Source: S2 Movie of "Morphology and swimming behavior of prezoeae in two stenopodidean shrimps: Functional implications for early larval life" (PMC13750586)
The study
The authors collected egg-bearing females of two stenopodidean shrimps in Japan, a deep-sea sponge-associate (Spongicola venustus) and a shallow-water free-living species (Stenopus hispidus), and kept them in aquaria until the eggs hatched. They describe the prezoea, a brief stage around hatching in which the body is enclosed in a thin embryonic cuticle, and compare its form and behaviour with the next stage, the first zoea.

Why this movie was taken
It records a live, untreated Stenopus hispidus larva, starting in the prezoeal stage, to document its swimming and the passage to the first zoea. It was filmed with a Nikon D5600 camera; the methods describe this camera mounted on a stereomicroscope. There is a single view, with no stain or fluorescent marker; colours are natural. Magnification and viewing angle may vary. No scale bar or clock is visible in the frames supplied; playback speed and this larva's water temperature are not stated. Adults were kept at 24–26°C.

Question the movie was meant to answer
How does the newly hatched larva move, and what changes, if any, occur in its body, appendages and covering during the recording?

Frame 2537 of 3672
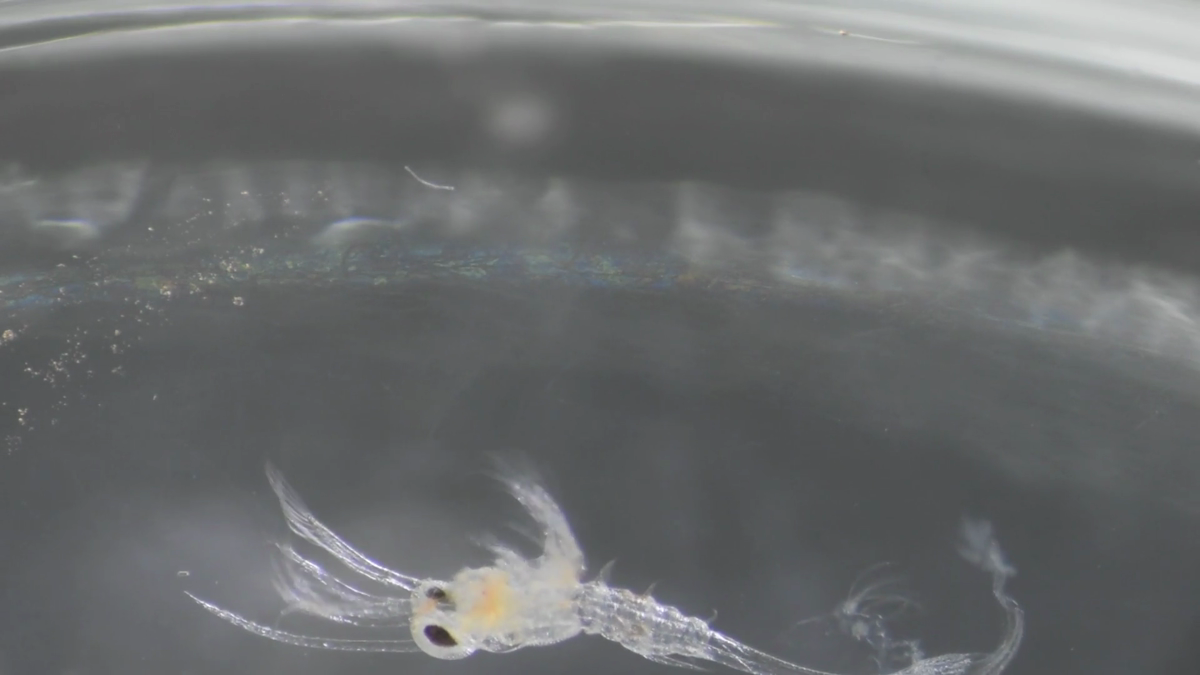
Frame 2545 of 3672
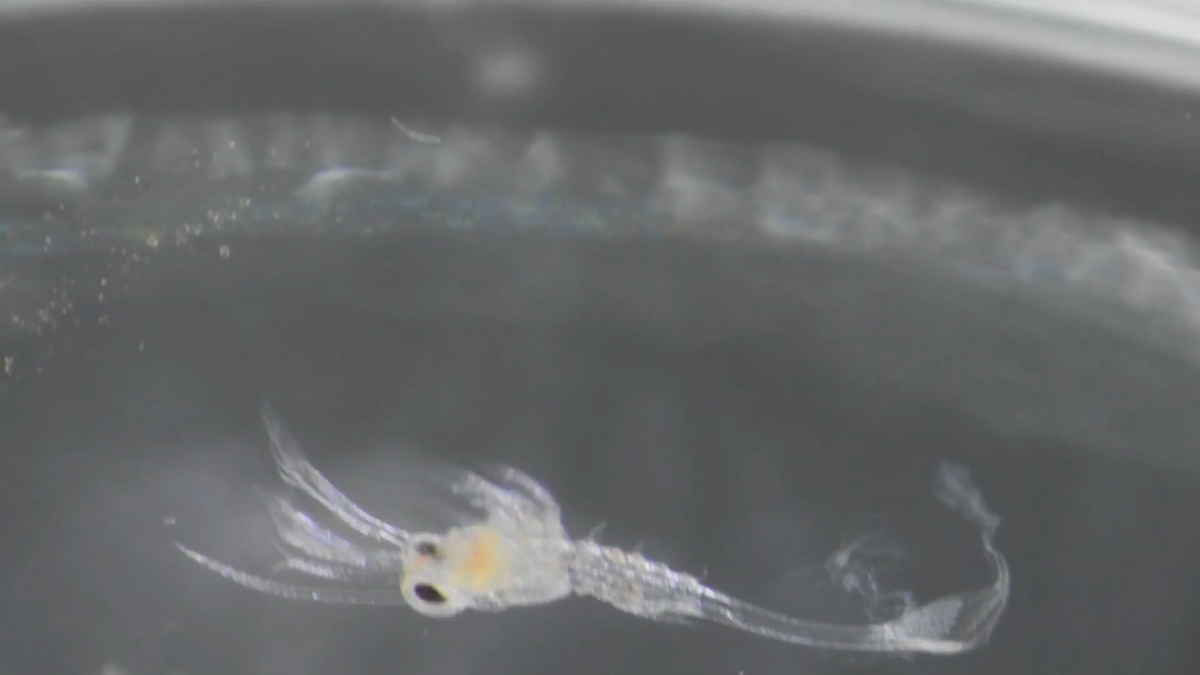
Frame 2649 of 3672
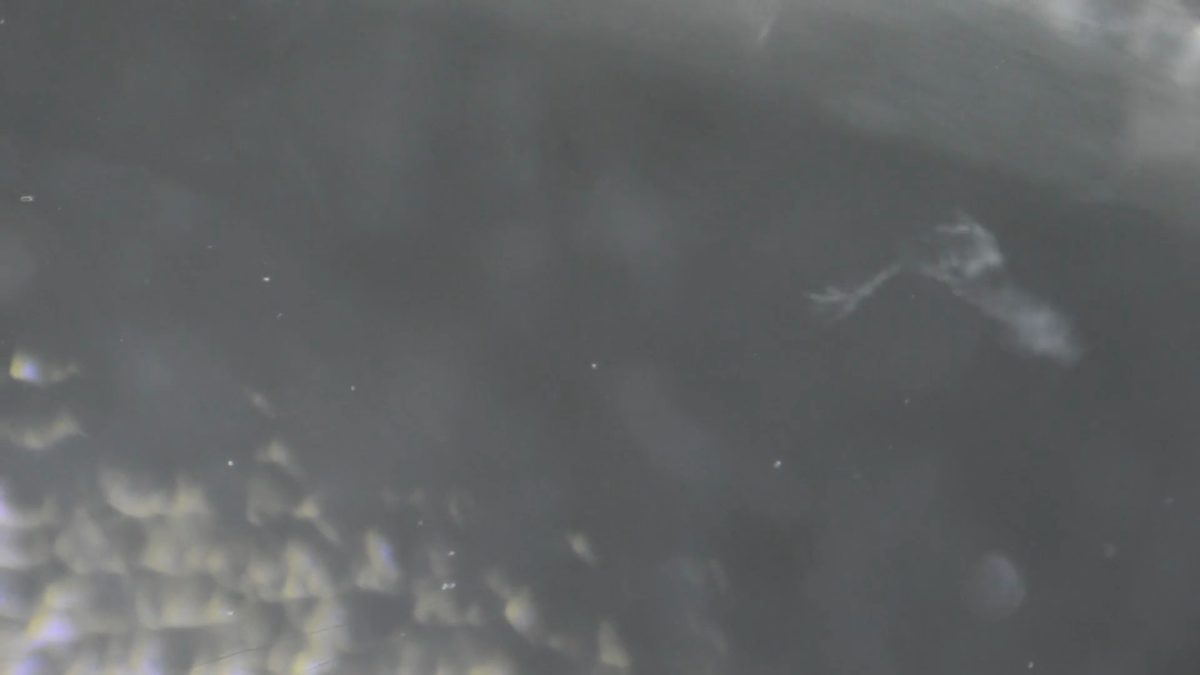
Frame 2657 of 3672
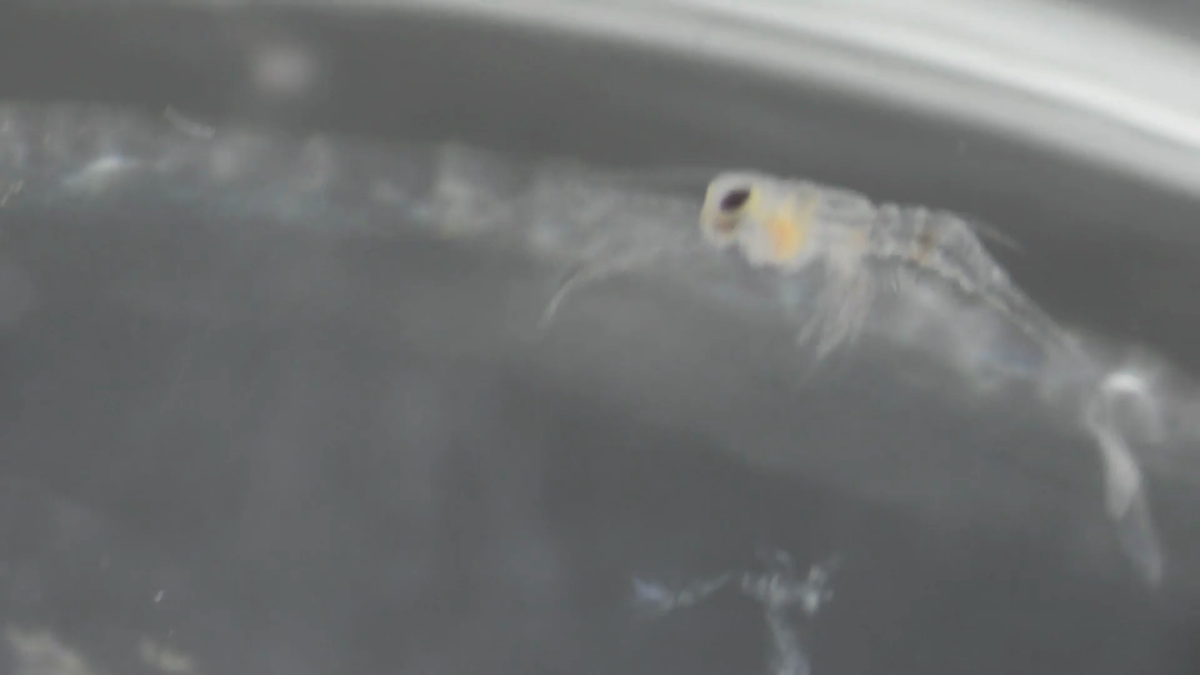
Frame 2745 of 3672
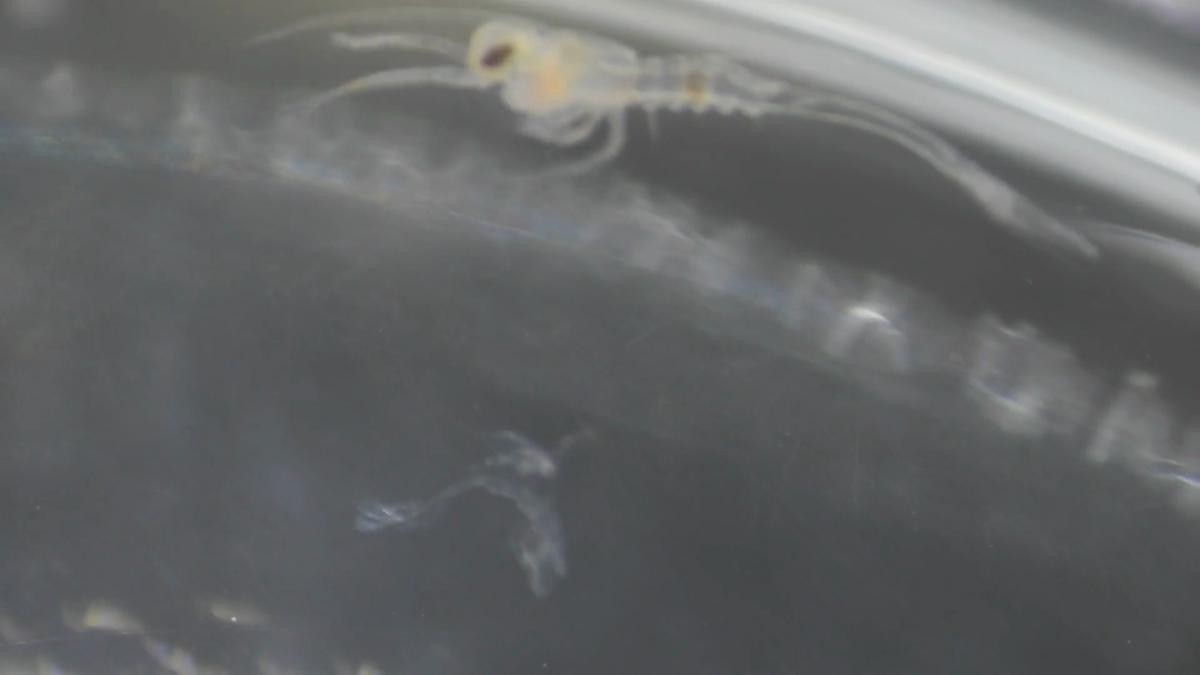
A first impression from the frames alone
Head appendages stop rowing just when their setae unfold and their paddle area increases. Seen: in the prezoea, slender head appendages are caught in wide arcs and swept-back poses (465, 1769). After limb release they become broad and feathery, and one makes a few sweeps in place. From about 2545 onward they are held forward while the thoracic limbs move. Inference: the switch is one of motor use, not just of surface area, since the better paddle is the one retired. The spread setae may now add drag, stability or sensory surface. No full beat rhythm is resolved in either stage.

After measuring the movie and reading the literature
Newborn shrimp larva swaps swimming limbs at moult
A hatchling coral shrimp rows with its second antennae, stops and folds them back while it sheds its first skin, then holds the newly spread antennae forward while its thoracic limbs move, a switch of swimming limbs that the source paper itself describes.

This hatchling of Stenopus hispidus changes its swimming limbs at the first moult, and the source paper says so. What could not be tested comes first: no thrust, flow or paddle area was measured, and no high-speed film shows a free first zoea.

In the prezoea the second antennae swing between forward and swept poses. At least 14 of about 79 readable S2 samples show one clearly lateral or swept, though in other spells they rest forward. S2 was sampled every seventh frame and cannot resolve a beat. The slow-motion S4 movie of the same species can: 22 strokes, median interval 14 frames. Spongicola prezoeae in S3 row too, so 2 of 2 swimming movies agree.

The first reader's timing is wrong. The last varied poses are near frames 1730-1786. One antenna is then held in an arc, and from about 1954 the antennae lie back along the body until 2395. At 2402 the cuticle frees them: motion in the antennal box jumps from about 1.1 to 9.4 with background at 0.3. They then move in place for about 100 frames. So rowing ends some 500-600 frames before the setae spread.

From 2514 to the end, none of about 140 readable samples shows a lateral or rearward antennal sweep, while the thoracic limbs change pose. In 3543-3592 antennal motion is near control (4.2 against 3.4) and thoracic motion is 12.6. Against this, in 3277-3403 antennal motion is 4.9 with control 1.9, close to the thoracic 6.3, so small strokes or body rocking are not excluded. S1 shows the same order in one Spongicola.

The best explanation is a change of swimming limb: antennae work while the thoracic limbs are wrapped, and thoracic limbs take over once freed. The order and postures are seen in one Stenopus and one Spongicola moult. Thoracic thrust and any neural switch are inferred. An ecdysis pause explains the stop but not why freed, mobile antennae do not visibly resume.

The claim that a better paddle is retired fails. Fig 4C already draws long plumose projections on the prezoeal antenna, the text describes nine sheathed plumose setae, and zoom increases during the movie.

The paper reports antennal strokes in the prezoea (Fig 6), thoracic beating in the first zoea, and 'a major functional shift in locomotory strategy'. It also notes that swimming stops before ecdysis. What remains is a frame-level order and a posture count in one larva. High-speed film of free first zoeae would settle whether the antennae still contribute.

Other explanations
(1) Ecdysis pause only: the moult itself immobilises the antennae. For: swept back and quiet from about 1954 to 2395. Against as full account: freed and mobile 2402-2500, yet no visible rowing in the remaining approx. 1150 frames. About 80% as the reason for the stop, 10% as the whole. (2) Rest, soft cuticle or wall contact: rowing may return later. For: short record, and the prezoea also holds antennae forward for spells such as 470-512 and 1359-1429. Against: paper states thoracic swimming in first zoeae. About 10%. (3) Sampling hides small fast antennal strokes. For: every 7th frame, above-control motion in 3277-3403. Against: the same sampling catches wide poses before the moult and none after. About 7%. (4) Spread setae add drag, stability or sensing: untested, no evidence either way.

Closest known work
PMC13750586 (opened; source paper): same species, movie and antenna-to-thorax switch. It is the only paper opened. Left as new: only a frame-level order in one larva (rowing ends about 500-600 frames before the setae spread) and a count of forward-held antennae afterwards. Its refs 10-13 (antennal swimming in stenopodidean prezoeae, including Stenopus hispidus) and 25-27 (spiny-lobster naupliosoma rowing with antennae until the moult to phyllosoma) are known here only through its text. PMC4429915, PMC4684318: abstracts in search only, background on nauplii. Searches 25-27, 34, 35 found no separate account.

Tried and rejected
Whole-movie yolk tracking failed against the dish wall and sequential tracking lost the larva, so S2 poses were scored by eye, unblinded. First S4 tracker locked on the tail, replaced. Welch spectra (51.2 and 6.4 frames in S4) and left-right correlation (0.16 in S4, -0.08 in S3) were spoiled by dropouts and gave no clean rhythm or synchrony; peak tracking and autocorrelation used instead. Head registration kept 1 of 10 frames for 2563-2626 and 15 of 29 for 1345-1541; neither used, so motion before and after the moult is not compared in one unit. S3 interval (20-22 frames) is only supportive, as the head axis drifted. No Hz value is claimed; file frame rate unverified.

